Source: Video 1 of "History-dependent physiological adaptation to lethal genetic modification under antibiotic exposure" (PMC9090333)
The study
The authors combine a light-inducible recombinase with long-term single-cell tracking in a microfluidic device (mother machine) to ask how individual Escherichia coli cells respond when an antibiotic resistance gene is targeted for removal.

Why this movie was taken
It is part of the first test of the system, without drug. Strain YK0083 carries on its chromosome a loxP-flanked gene for chloramphenicol acetyltransferase fused to mCherry (mCherry-CAT), and a plasmid encoding photoactivatable Cre (PA-Cre), two Cre fragments designed to join under blue light. Cells grow in a narrow channel, closed at one end, fed with flowing M9 minimal medium. One panel: phase contrast in grayscale merged with mCherry-CAT fluorescence in red. Blue light is on from -30 to 0 min, marked '+ BL'; the printed clock, in minutes, runs from -630 to 1190. The inducer IPTG is removed from the medium after illumination. Scale bar 5 µm.

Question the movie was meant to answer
Does blue light affect the mCherry-CAT signal or the growth and division of these cells in the absence of drug, and if so, when and how?

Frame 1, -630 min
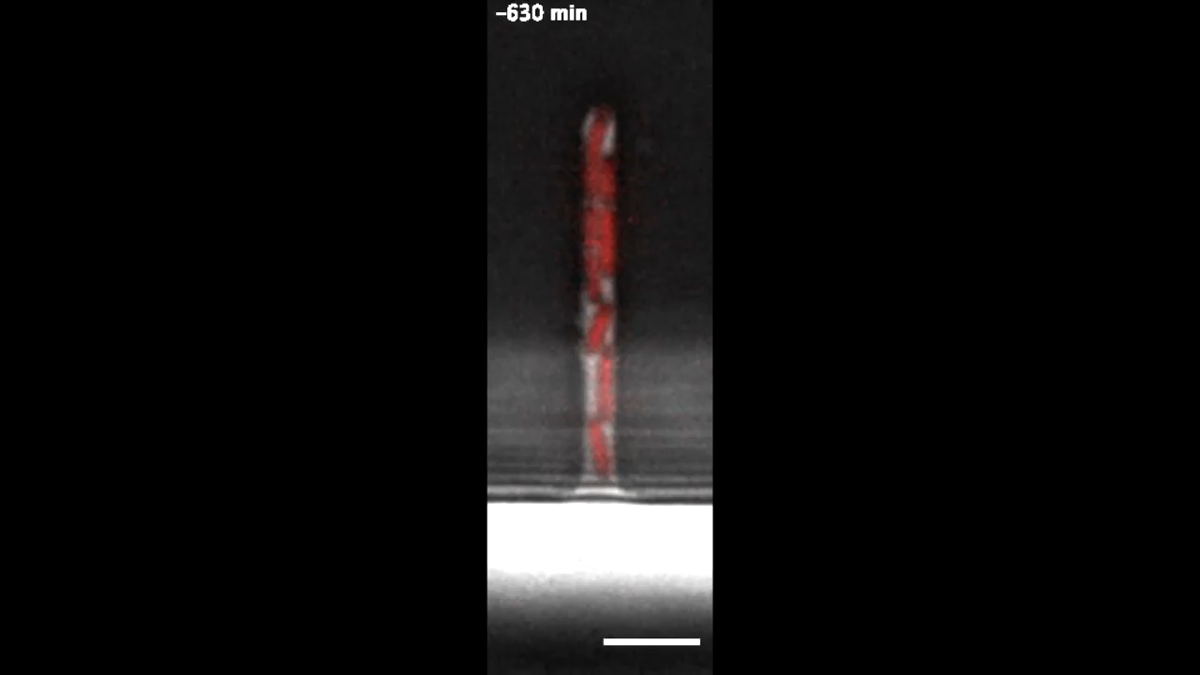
A column of *E. coli*, about 20 µm long, is growing in a channel closed at one end, with every cell apparently still making the resistance protein. Flowing M9 medium passes the open end and supplies nutrients by diffusion. In such devices, growth and division push cells outward until the flow carries them away, while the cell at the closed end stays and founds the lineage that can be followed for many generations.

Each chromosome carries the loxP-flanked *mCherry-cat* gene. CAT inactivates chloramphenicol by acetylating it, but with no drug present that activity should be dispensable. Blue light should join the Cre fragments so that the recombinase can excise the gene. Excision would stop new synthesis without destroying existing protein, so mCherry-CAT should then fade mainly by dilution as cells grow and divide. The experiment asks whether this happens, in which cells, and whether growth suffers.

At -630 min, 10 h before illumination, mCherry-CAT fills the cell bodies along the whole column, so there is no sign of gene loss without light. In the inner half the labelled cells fill the channel's width and probably lie two abreast, while farther out narrow, slanted rods lie singly. Overlapping cells could explain why the inner signal is stronger, although expression may also vary. Growth rate cannot be judged from one frame.

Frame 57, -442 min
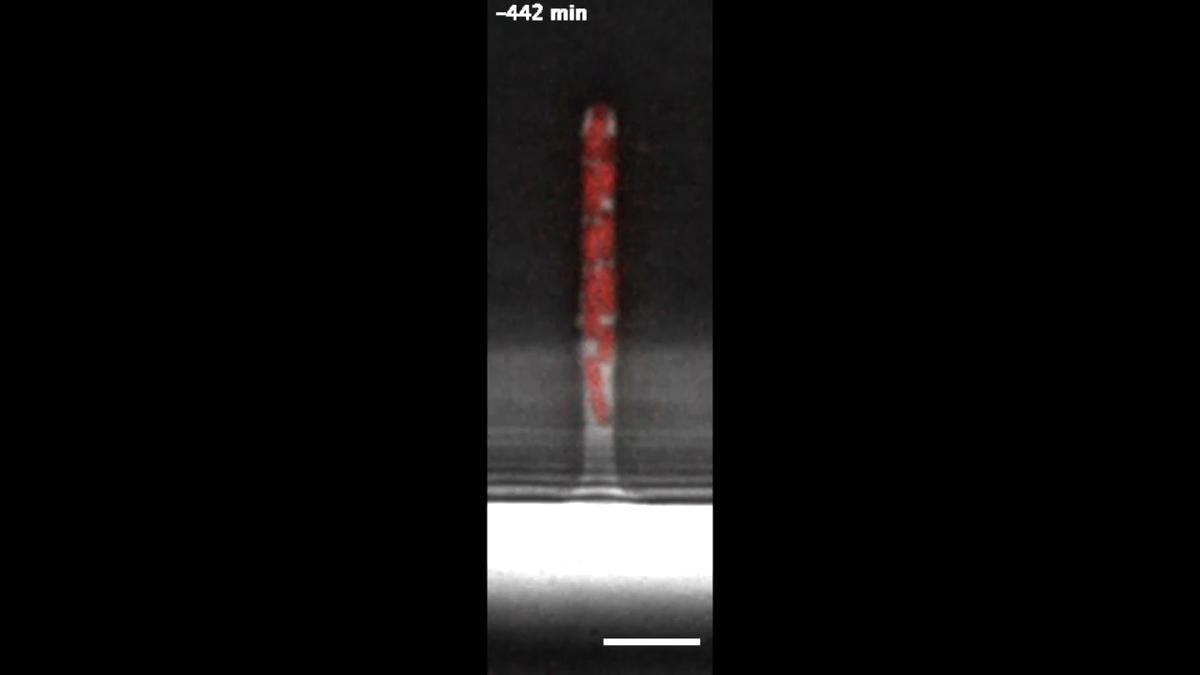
The cells are growing, dividing and leaving the channel while continuing to make mCherry-CAT. The outermost cells repeatedly advance toward the mouth and then drop away: the outer end is pulled back at -598 min, reaches the mouth again by -506, is short at -474, reaches it once more at -462 and has been cut back by -450. The present file, about 16 µm long, is therefore a snapshot between washouts rather than a sign of slowed growth.

Growth dilutes every protein, so a signal that stays strong across these rounds of growth and loss means the cells are replacing mCherry-CAT by new synthesis. No cell visibly turns dark, which argues against frequent Cre activity before illumination, although rare excision elsewhere cannot be ruled out from one channel.

The inner cells still fill the channel's width, probably two abreast, while the outer ones are narrower and often lie slanted. The overlap would help explain the stronger inner signal.

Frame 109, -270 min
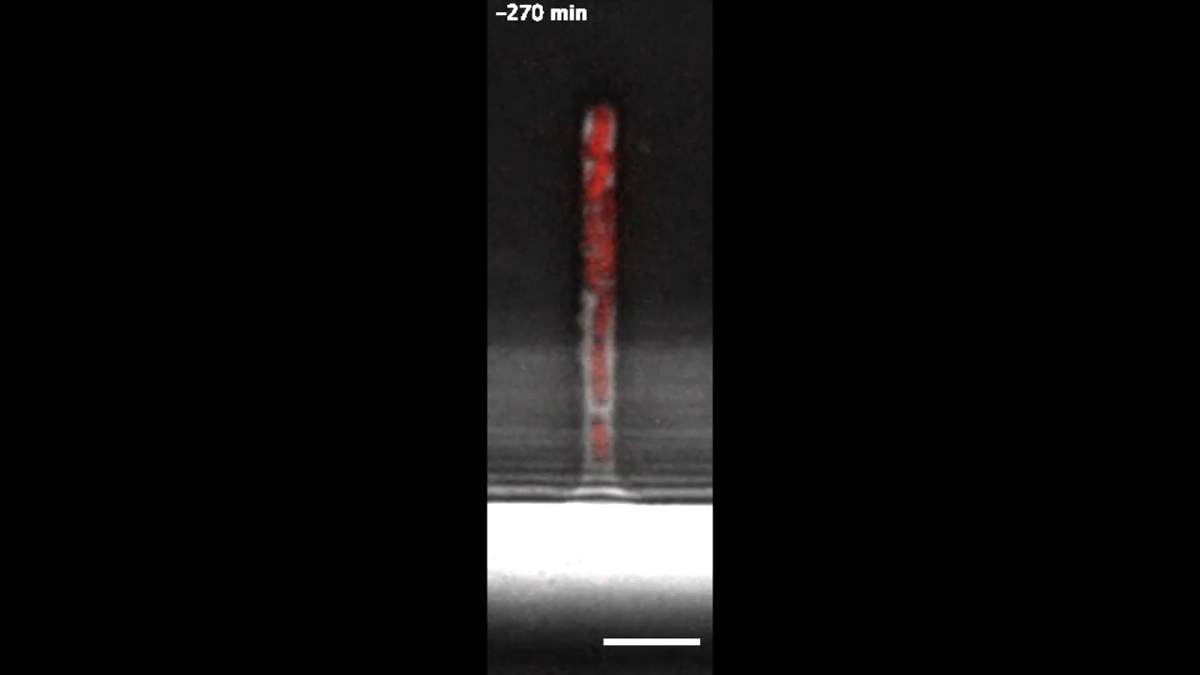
The founder cell at the closed end divides, and both daughters keep making mCherry-CAT. At about -400 min it is a single slanted rod roughly 3 µm long; a notch deepens from -390, and by about -374 there are two cells, each near 2 µm. They become the brightest cells in the channel and still are at -270, lying singly with gaps beside them.

They grow slowly: over the next hundred minutes the founder lengthens only to about 2.5 µm and its outer sister to about 2.8. Slow growth with continued synthesis would concentrate a stable protein, although higher expression or a cell's position in focus could also explain the brightness.

Farther out, growth and washout continue: the file is short at -394 and by -270 again extends close to the mouth. Cells packed two abreast give way to a single line in the outer half by about -310. These cells look dimmer but remain labelled, and losing the overlap probably explains part of that, so this gives no clear evidence of gene excision. Such variation between cells is the baseline for judging any later fading.

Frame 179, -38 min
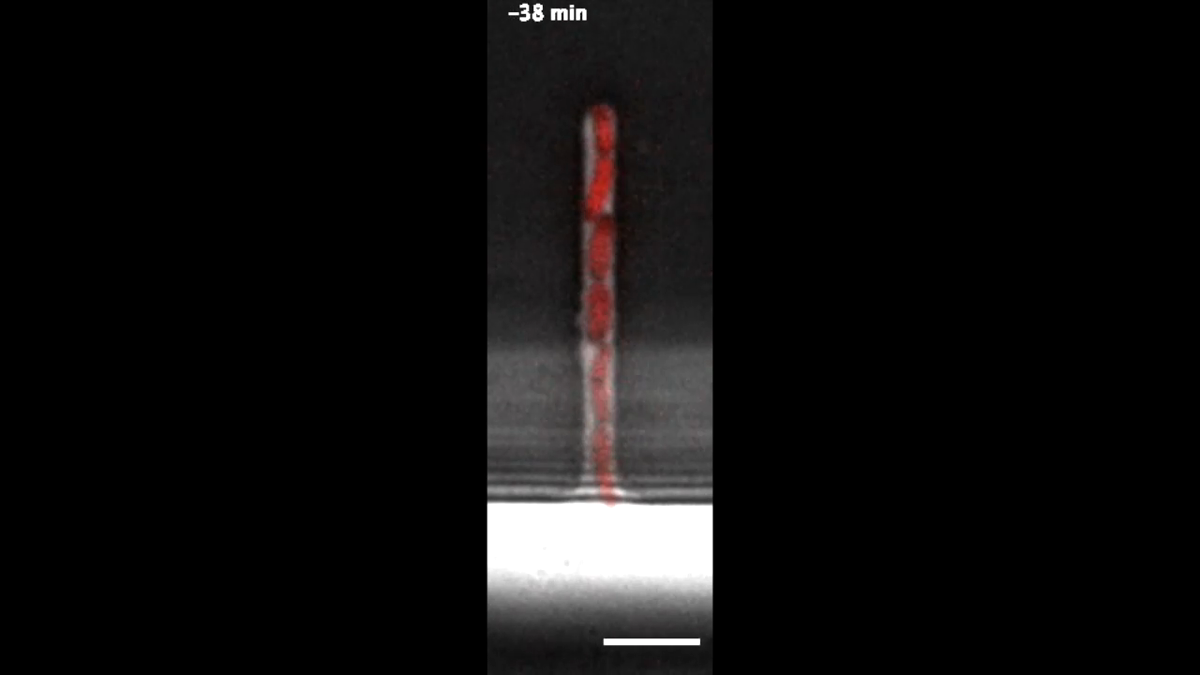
The founder cell at the closed end completes another growth and division cycle in the last hours before illumination. It starts about 2.5 µm long, lengthens to about 4.5 µm by -114 min, pinches near its middle from about -90, and at -38 is clearly two cells, both still bright with mCherry-CAT. The lengthening takes just under three hours, but about five hours separate this division from the previous one near -385, because the young cell grew little at first. Growth here is slow, then, but not arrested.

Because its volume roughly doubled without obvious dimming, this lineage must have kept synthesising mCherry-CAT. Its neighbour, bright at -270, divided by -194 into dimmer daughters, perhaps through dilution, lower expression or a change of focus. Farther out, labelled cells repeatedly reach the mouth and are lost, for example around -230, -170 and -90, and reach it again by -38.

Eight minutes before blue light, every visible cell is still labelled, so neither the plasmid nor division alone has produced detectable gene loss here.

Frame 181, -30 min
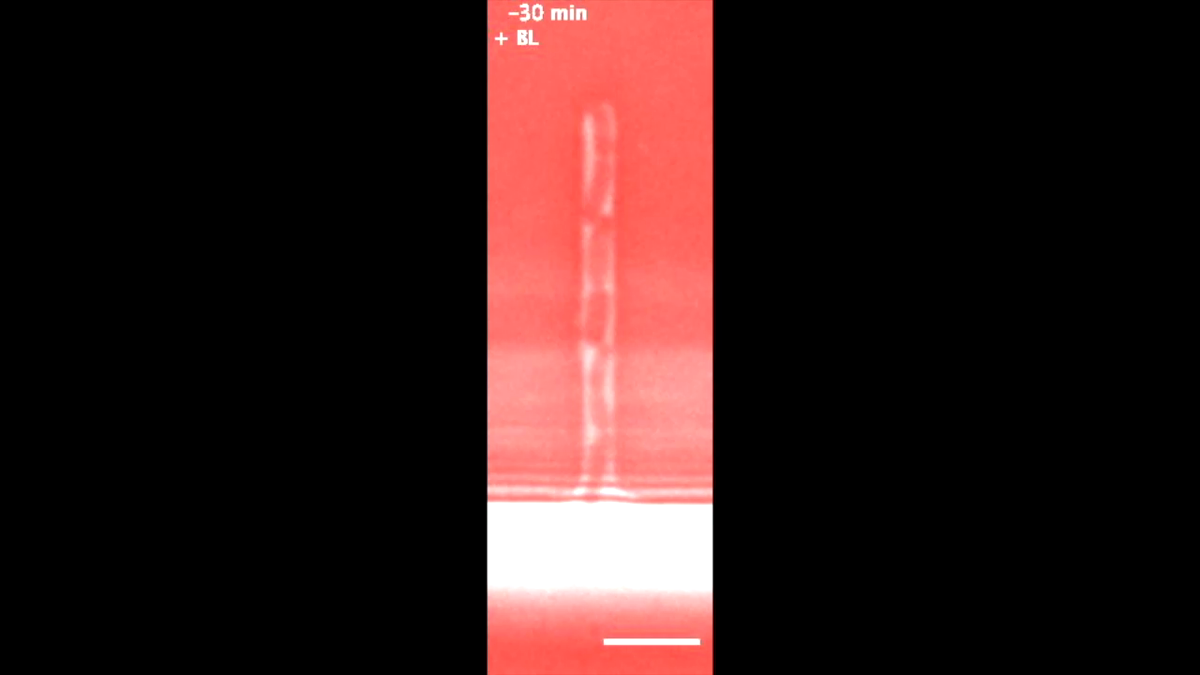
The cells are now under blue light, which should make the two PA-Cre fragments bind each other and rebuild an active recombinase. That enzyme can then join the two *loxP* sites and cut out *mcherry-cat*, but neither step is visible here. The signal filling the whole field, including cell-free areas, comes from the illumination and hides mCherry-CAT, so it is not a burst of expression.

Cell outlines remain readable in phase contrast: the file keeps the same order and still reaches the mouth, with no cell lost or visibly damaged as the light comes on. Four minutes earlier every cell was still labelled.

Even prompt excision would leave existing mCherry-CAT and its mRNA in place. A growing cell may also carry more than one copy of the locus, all of which must be cut to stop synthesis. With the innermost cells taking about three hours to double, 30 min of light should cause little dilution, so any fading should come mostly afterwards.

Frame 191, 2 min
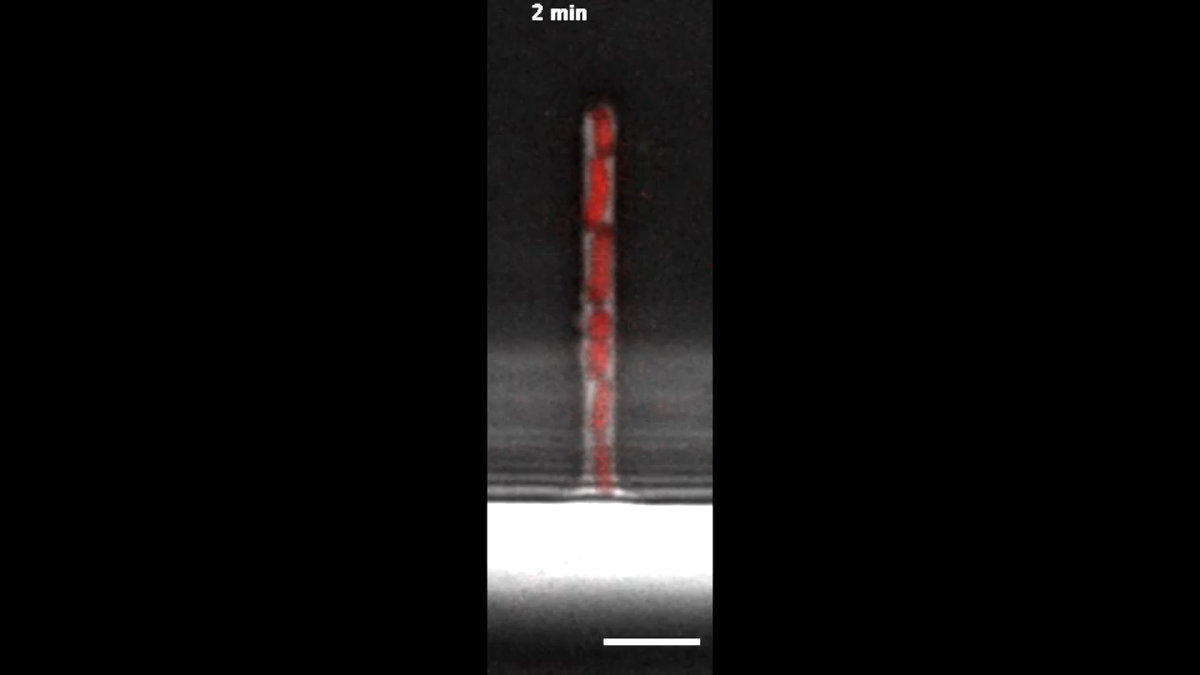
The cells grew through the 30 min of blue light, and all of them come out still carrying mCherry-CAT. In the middle of the file, one cell lengthens from about 3 to 3.6 µm, starts to narrow near its middle by -6 min, and at 2 min has a dim notch there that suggests division is under way. It pushes its outer neighbours toward the mouth. The file was already full, so some outer cell material must have been carried off. At the closed end the founder stays near 2.2 µm, but its outer sister lengthens from about 3.4 to 4 µm. The light therefore causes no immediate arrest or lysis. That was not a given, since repeated blue exposures under a microscope can arrest *E. coli* (PMC7193368), although at a different dose.

The inner cells have the same signal as just before illumination and remain brighter than the outer ones, so no cell has clearly lost signal. This does not mean that Cre failed: a cell that has just lost the gene would still hold nearly all its old protein. With light off, the Cre fragments should separate, and removing IPTG should stop their supply, but any excision already made is permanent. Whether each lineage fades over its coming divisions will be the test.

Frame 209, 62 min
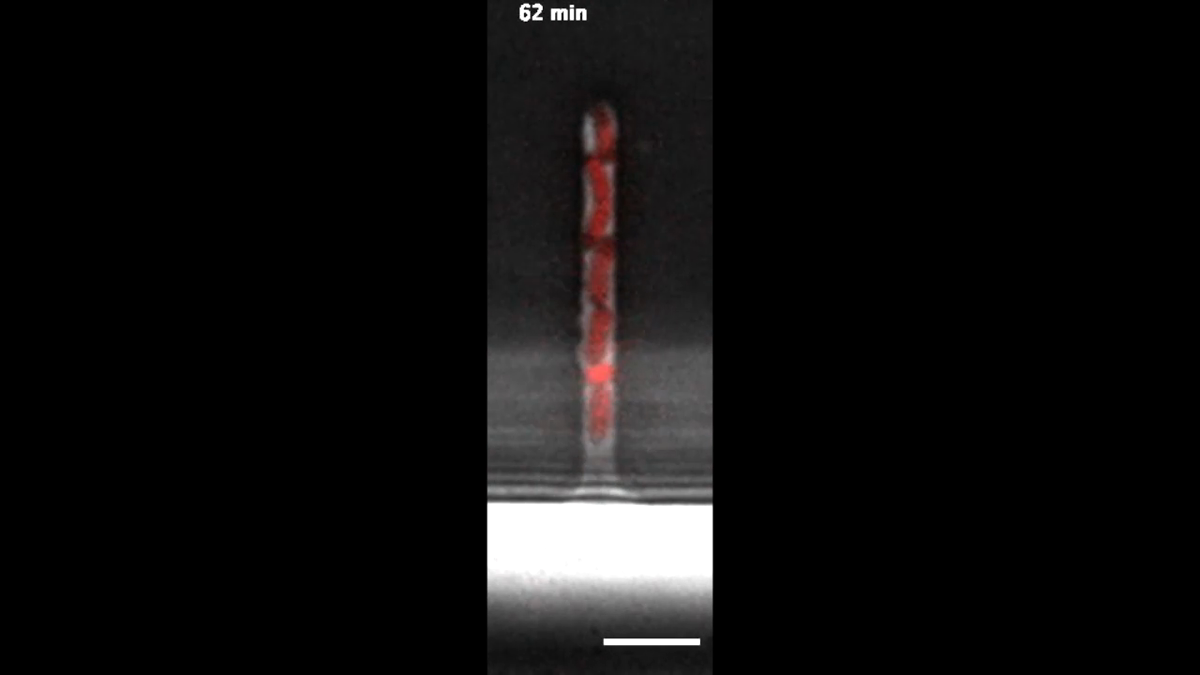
The cells keep dividing and leaving the channel in the hour after blue light, so Cre activation has not stopped growth. The notched mid-file cell completes division by 14 min. The longer cell just inside it pinches, and by 42 min it is two separate cells. Together with growth farther in, this pushes the outer neighbours outward, and the file loses cells at the mouth around 14, 42 and 62 min.

The brightest cell is probably not making a burst of mCherry-CAT. It is the short inner daughter of that first division, which tilts from 22 min and lies across the channel by 42, brightening as it turns. A tipped rod probably stacks more protein along the optical axis; faster synthesis is a weaker explanation.

The inner cells look modestly dimmer by 62 min, including the one at the closed end, which has barely lengthened. Dilution alone should therefore contribute little there; bleaching or focus may add to it. Every visible cell is still labelled, so excision remains unproven.

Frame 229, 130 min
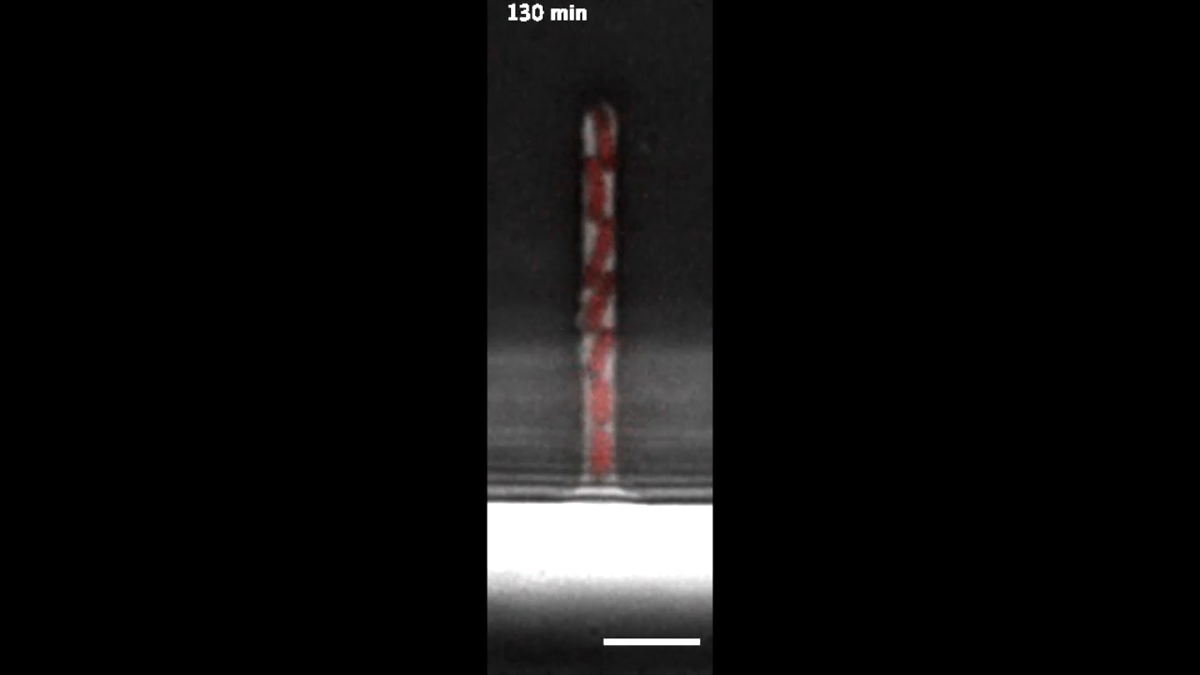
The cells now look as though they are losing mCherry-CAT while still growing. By 130 min the inner cells show about half the signal they had at 2 min, and several neighbours fade together rather than one cell going dark. The long bent cell next to the founder, already pinching at 62, separates into two by about 90 min, and a mid-file cell divides by 122. The outermost cell pokes out of the mouth at 98 and is gone at 106, then growth refills the file.

Gradual fading is what excision predicts: synthesis stops, and the remaining protein is shared among growing daughters. It is not yet proof, since reduced expression or bleaching could look similar. From 2 to 98 min the founder lengthens by only about a tenth yet loses some 40% of its displayed signal, so dilution alone fits it poorly; bleaching or degradation may add, and display scaling could exaggerate the drop. It then begins to lengthen, to about 2.9 µm by 130.

The two outermost cells are now brighter than the inner ones, about as bright as cells near the mouth were at 2 min, so they have faded less.

The tilted cell's brightness fades by 86 min as it realigns and moves outward, too fast for dilution, which supports the optical explanation.

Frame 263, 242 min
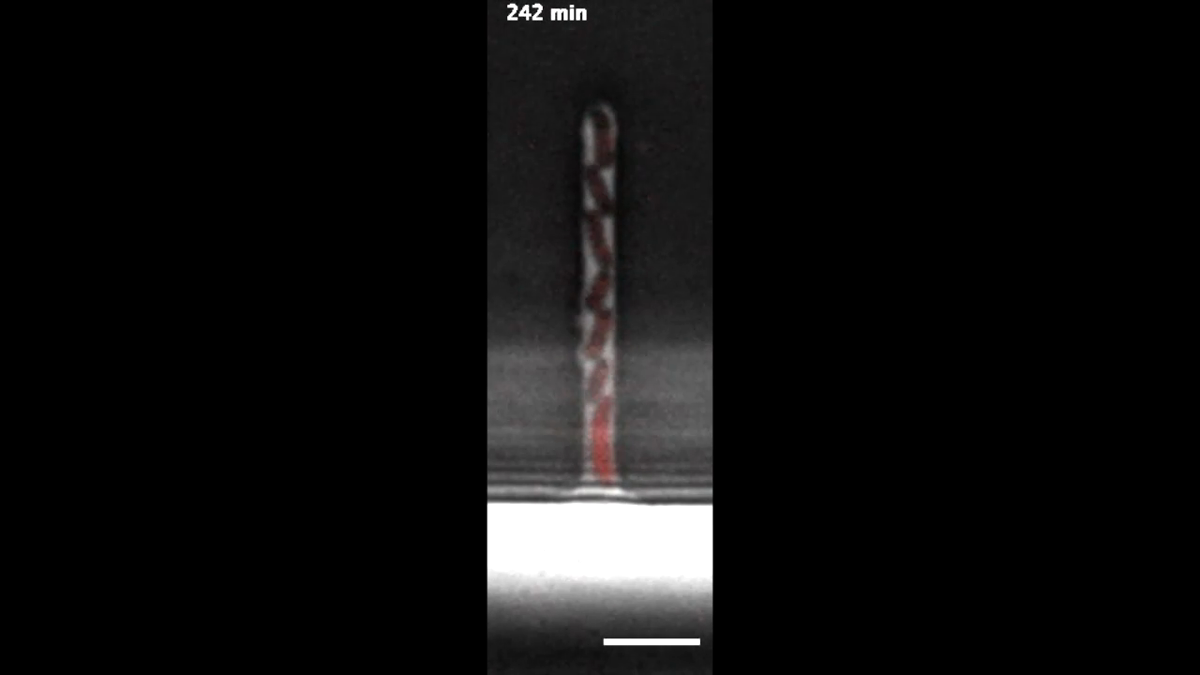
The inner lineages are now losing most of their visible mCherry-CAT while they continue to grow and divide. The founder lengthens from about 2.9 µm to 3.6 µm by 166 min and is two cells by 178. Its neighbour has split by about 170, and the founder's inner daughter has regrown to nearly 3 µm at 242. The slow phase was therefore temporary.

The inner cells dim progressively through these divisions, to under a fifth of their signal at 2 min, as expected if Cre excised *mcherry-cat* and growth is diluting the remaining protein. Bleaching or degradation may contribute, since not every drop matches a growth step.

The outer cells differ from one another. From 166 to 194 min dim cells at the mouth lie just outside a brighter one. After they wash out, the brighter cell, about 3 µm long, grows into two daughters of about that length by 222 without dimming. Such doubling should have halved a protein no longer made, so this lineage was probably still synthesising mCherry-CAT and had kept an intact copy. In batch culture some cells of this strain keep the gene even after an hour of light (PMC10262074). Because it shared the light, imaging and loss of IPTG, its neighbours' fading is unlikely to be a general effect of any of these. One daughter is lost as the file slips at 238; the other is still strongly labelled at 242.

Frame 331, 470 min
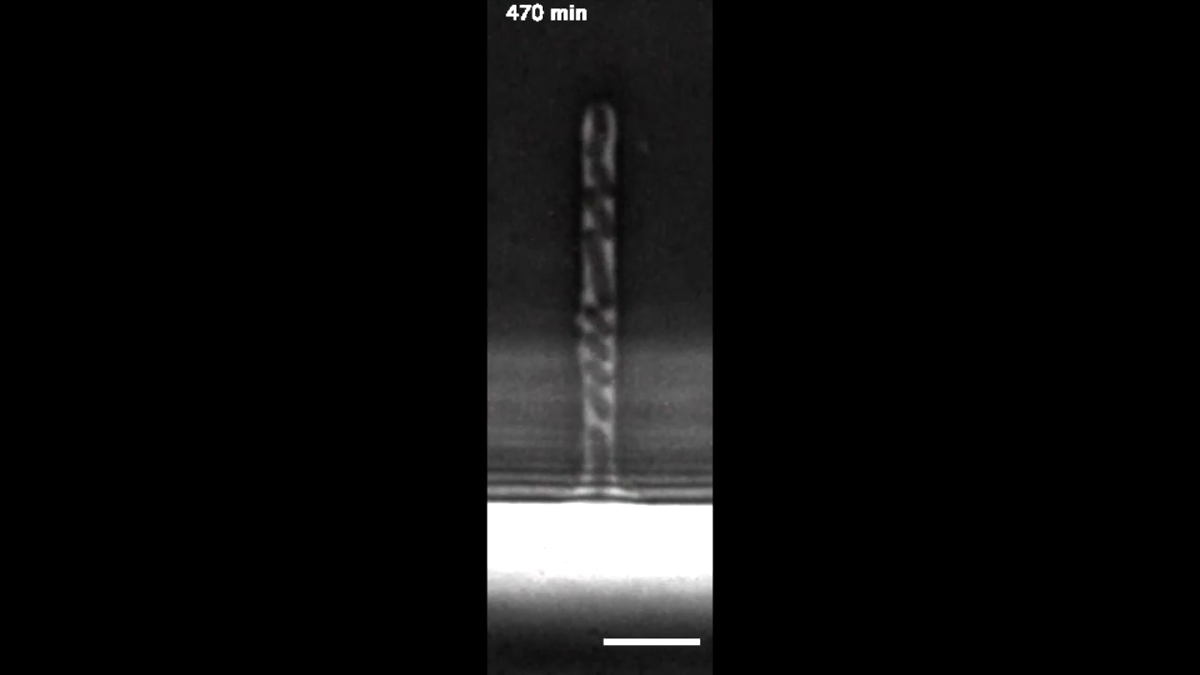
The cells have now lost essentially all visible mCherry-CAT while still growing and dividing. The strongly labelled outer cell reaches the mouth and is carried off between 262 and 266 min, so the fate of its lineage cannot be followed.

The cells farther in fade gradually instead. The outer ones still carry clear signal at 322 min, only a trace remains at 358 to 394, and no cell stands out at 470. Meanwhile the founder lengthens to about 4.5 µm by 342 and is two cells by 350. Its outer daughter grows from about 3 µm to more than 4 and divides by 438, and the founder itself regrows to about 3.7 µm and is pinching again at 470. Short slanted cells replace longer ones farther out. Elongation and division continue without obvious filamentation or lysis.

Before illumination, similar growth left the signal strong; now nothing replaces the diluted protein. That favours Cre excision over simple dilution, though lasting repression would look the same. Washout also narrows the population to inner lineages, so uniform darkness partly reflects shared ancestry. A little CAT below detection may persist.

